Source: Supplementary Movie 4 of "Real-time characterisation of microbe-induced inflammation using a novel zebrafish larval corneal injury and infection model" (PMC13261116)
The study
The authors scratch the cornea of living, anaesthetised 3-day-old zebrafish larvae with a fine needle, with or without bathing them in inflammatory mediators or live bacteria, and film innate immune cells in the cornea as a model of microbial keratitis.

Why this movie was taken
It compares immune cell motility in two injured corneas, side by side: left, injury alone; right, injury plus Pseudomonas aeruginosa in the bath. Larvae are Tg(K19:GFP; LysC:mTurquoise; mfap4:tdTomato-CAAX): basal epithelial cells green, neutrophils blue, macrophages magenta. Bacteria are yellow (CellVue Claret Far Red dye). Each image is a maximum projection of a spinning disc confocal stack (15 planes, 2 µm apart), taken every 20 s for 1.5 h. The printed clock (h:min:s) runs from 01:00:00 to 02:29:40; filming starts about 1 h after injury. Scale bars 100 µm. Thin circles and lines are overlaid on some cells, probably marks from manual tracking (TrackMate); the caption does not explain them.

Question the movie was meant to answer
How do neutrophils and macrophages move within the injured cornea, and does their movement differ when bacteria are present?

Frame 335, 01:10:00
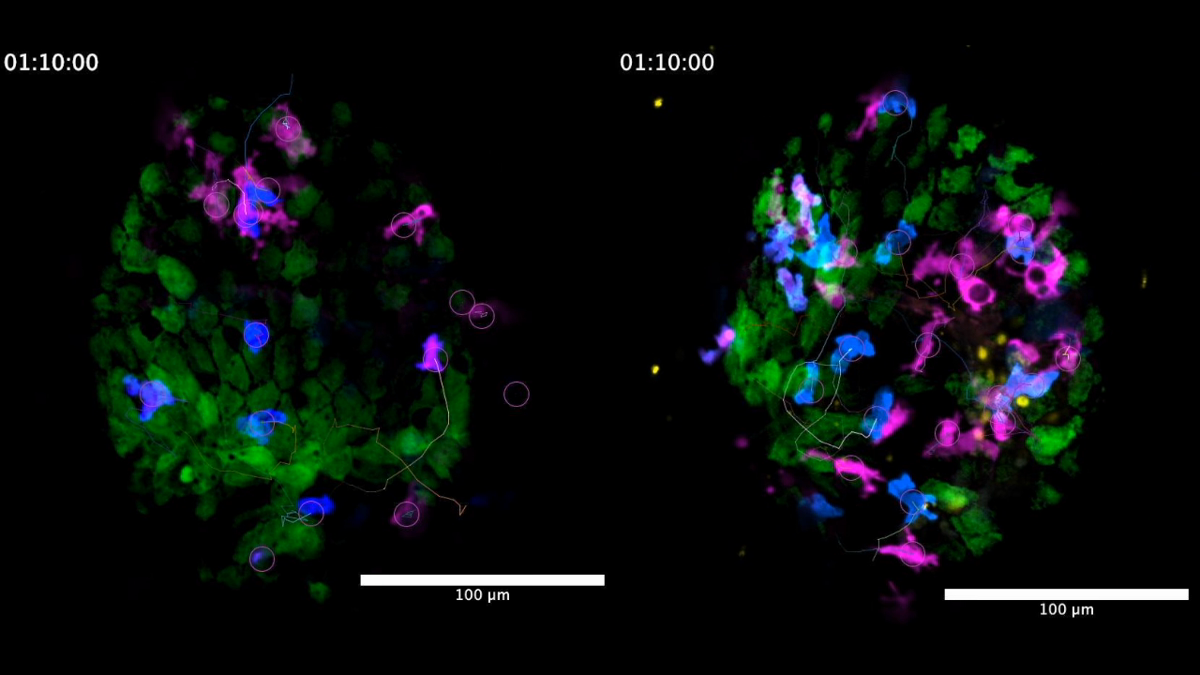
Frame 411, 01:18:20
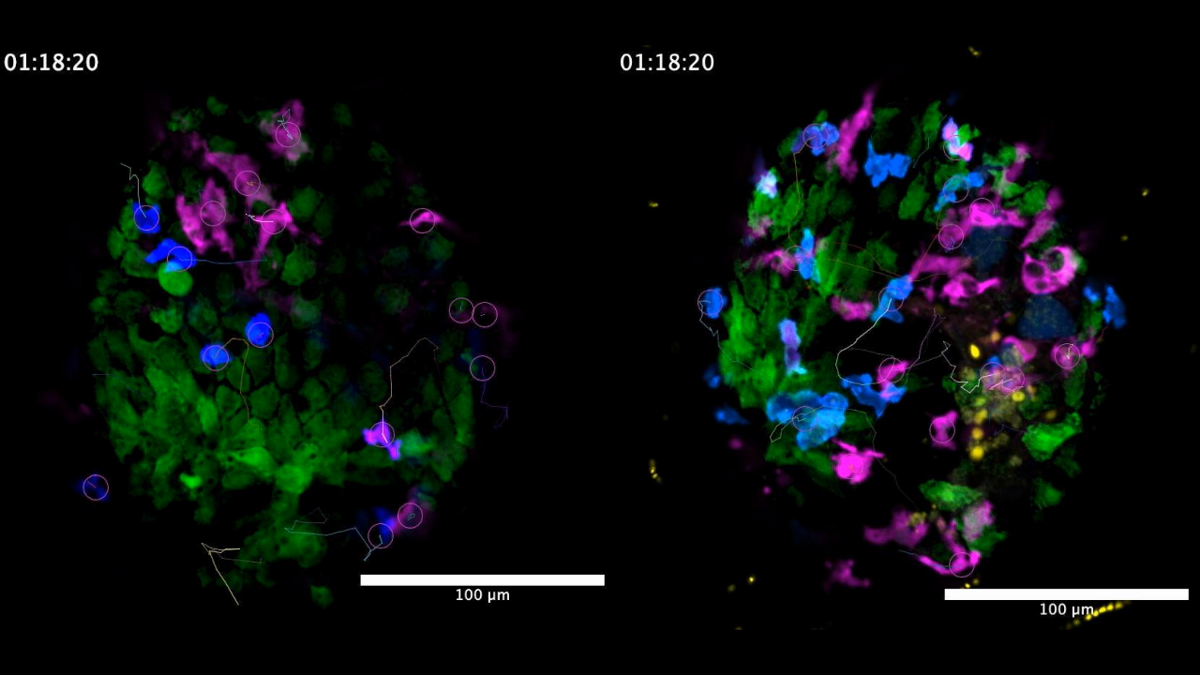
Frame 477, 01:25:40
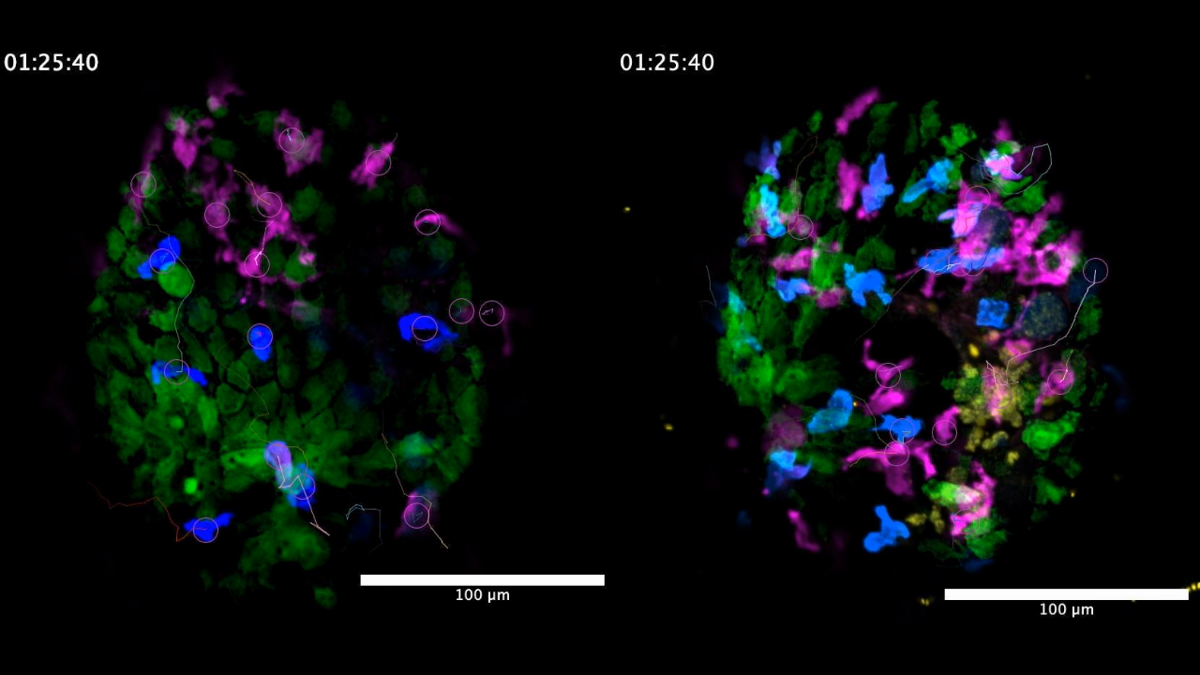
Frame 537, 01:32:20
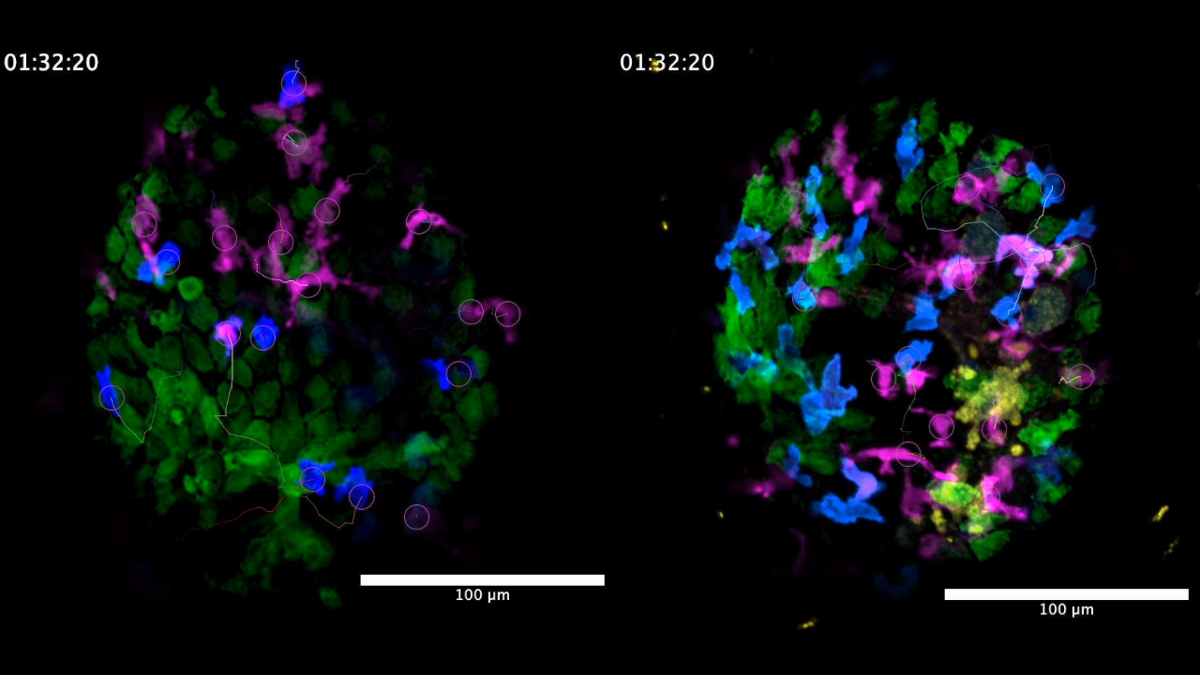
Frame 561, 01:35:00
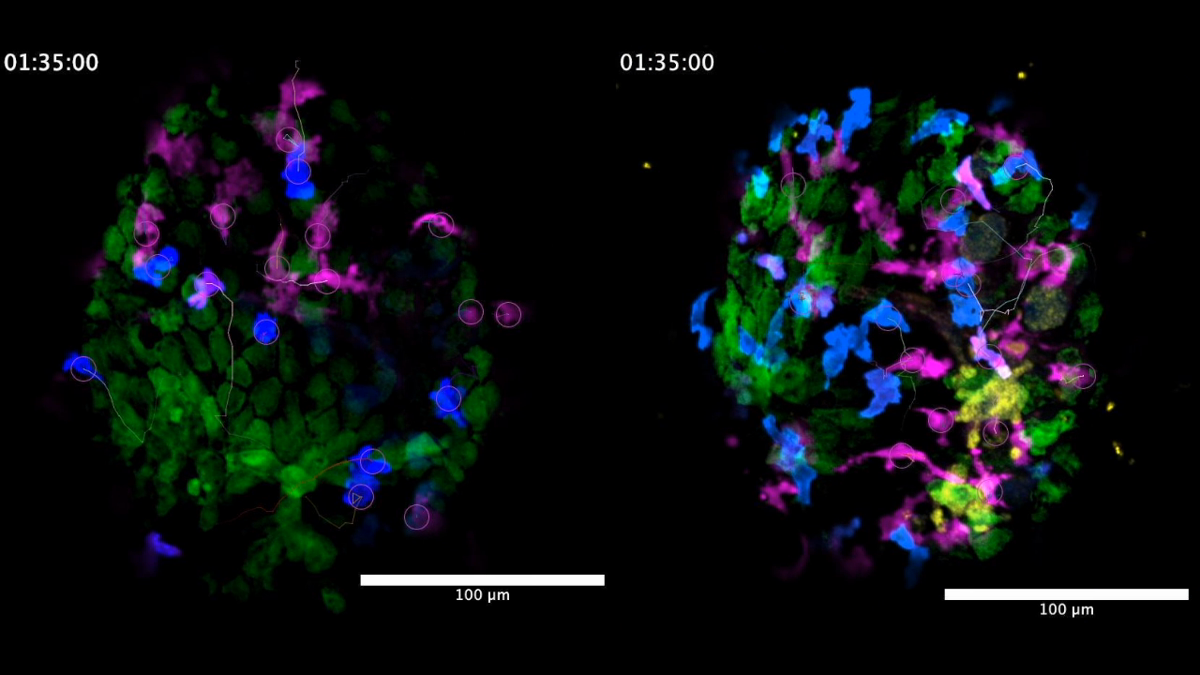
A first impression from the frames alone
Ordered fate of the large bodies: dim neutrophil-channel signal first, bacterial dye second, loss third. Seen: epithelial-sized bodies (roughly 20 µm) become visible as dim, partly angular shapes in the neutrophil channel by about 01:07–01:18, with little dye. They round up and gain granular dye signal from about 01:25–01:45, then the lower one dwindles to a speck by about 02:08. Inference: the order suggests host cells that became damaged before they loaded with dye. The early signal could be autofluorescence of a dying cell or uptake of leaked mTurquoise. If so, dye entry follows damage and does not start it.

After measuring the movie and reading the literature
Damaged corneal cells glow first, bacterial dye follows
In one scratched, infected fish cornea, two large and probably damaged cells first brightened in the blue channel and gained bacterial dye about 20 minutes later; one was then eaten by an immune cell, and the blue stage alone also appeared in eyes without bacteria.

What cannot be tested comes first: there is no death dye, no fish without the neutrophil reporter and no single planes. Cell death, membrane failure and epithelial identity are therefore inferred.

The order itself is real for both bodies the reader named (2 of 2, one fish). Body A, a polygon about 22 um across, is faintly blue at the start and brightens from 20 to 68 display units between minutes 65 and 79 with almost no dye. Dye granules appear as blue peaks. Half-rise times are 73.5 min for blue and 97.5 min for dye in A, and 76.5 and 94.5 min in B. Neighbouring GFP cells hold their levels meanwhile, so a whole-field focus or gain change is not the cause. A rounds and shrinks.

The third step is narrower. A is lost under a phagocyte that sits on it from about 01:51 until a speck remains at about 02:05. B keeps its dye beyond two hours. Loss is 1 of 2, and it is removal by a cell rather than simple dwindling.

Among six further sites, F, D and, less cleanly, C1 follow the order; E gains both signals with overlap, C2 has no clear blue phase and G is uninformative.

Sterile tissue shows that the blue stage needs no bacteria. Four of four spots picked in the bacteria-free cornea rise in blue. In sterile Movie 2 one outlined body gradually rises from 19 to about 45 and enlarges while green falls from 117 to 49, before neutrophils pile onto it. This supports alteration before dye. It does not exclude bacterial products as a cause in the infected eye.

Two readings fail. Blue also falls late in sterile spots, so its fall in A and B cannot be taken as leakage at dye entry, and bleaching may contribute. Granules in A looked more mobile than those in B early on, but persisted later, so bacteria and transferred membrane dye remain unresolved. Autofluorescence and acquired mTurquoise cannot be separated.

The best account is wound-damaged cells that later collect bacteria or shed dye and are cleared. The paper does not report it: I viewed Figs 4 and 5 and Supplementary Figs 1 and 3 and searched the text and review file. P. aeruginosa binding to dead epithelial cells, followed by engulfment, is known from culture (PMC5158079). What remains is a live corneal time course with a bacteria-independent blue stage about 20 minutes ahead of dye, in two bodies of one fish.

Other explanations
1. Bacteria or their products damage A and B before visible dye (20%). For: bacteria are present from the start, other sites carry dye by min 65-70. Against: blue stage also in sterile eyes. Visible dye does not time toxin, so 'dye does not start it' is not 'bacteria do not start it'.
2. Local focus or z-movement (7%). Against: neighbours steady, blue falls while yellow rises in the same outline, 30-um projection. Cannot be excluded without planes.
3. Source of blue, autofluorescence or acquired mTurquoise: cannot tell, about even. The blue-green hue of A only reflects display colour.
4. Yellow is transferred CellVue rather than bacteria (about 40%). For: macrophage vacuoles and other bodies also turn diffusely yellow. Granule test inconclusive: A early correlation 0.43 at 20 s (null 0.31), but A late 0.62 (null 0.31) and B 0.65 (null 0.35) persist; GFP neighbours' green 0.85 (null 0.19) and 0.73 (null 0.44). Persistence later argues against swimming; jostling may explain early A.
5. Bleaching explains part of the blue decline (20%, raised): sterile spots also fall late, though at different times. It cannot explain the rise or the dye.
6. Dead neutrophils (8%). Against: ~22 um, polygonal, slow brightening in place.

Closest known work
Nearest: PMC5158079 (passages opened). P. aeruginosa binds apoptotic and necrotic epithelial cells and is engulfed with them; it cites Schwarzer et al. on PAO1 moving to dying cells in scratched epithelia. Same: damage, then bacteria, then engulfment. Differs: cultured monolayers, epithelial engulfment. Left as new: an in vivo single-cell time course in cornea, with a bacteria-independent blue stage ~20 min before dye, in 2 bodies.
PMC7372224 (passages opened): zebrafish wounds, neutrophils contact necrotic tissue; dying neutrophils lose reporter then take up propidium iodide. Differs: fin, no bacterial dye in epithelium.
PMC8853526 (passages opened): invasion first, corneal cell death at 5-10 h; opposite order.
PMC8298094 (passages opened): pioneer neutrophil death in swarms; different cell.
PMC5699187 (not opened): lipophilic dye confounders.

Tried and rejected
Raw red for body B (macrophage contamination; unmixed index used). First texture test (duplicate frames, no null), redone, inconclusive. Fixed-point reading of Movie 2: its jump from 2 to 60 coincided with tracking anchors starting; replaced by outline following. Claim that sterile bodies keep rising, used against bleaching: withdrawn, they fall late. Claim that blue loss marks membrane failure: withdrawn. Fixed-point L1 discarded as macrophage. Whole-field focus or gain change rejected. Movie 3 cannot test it.

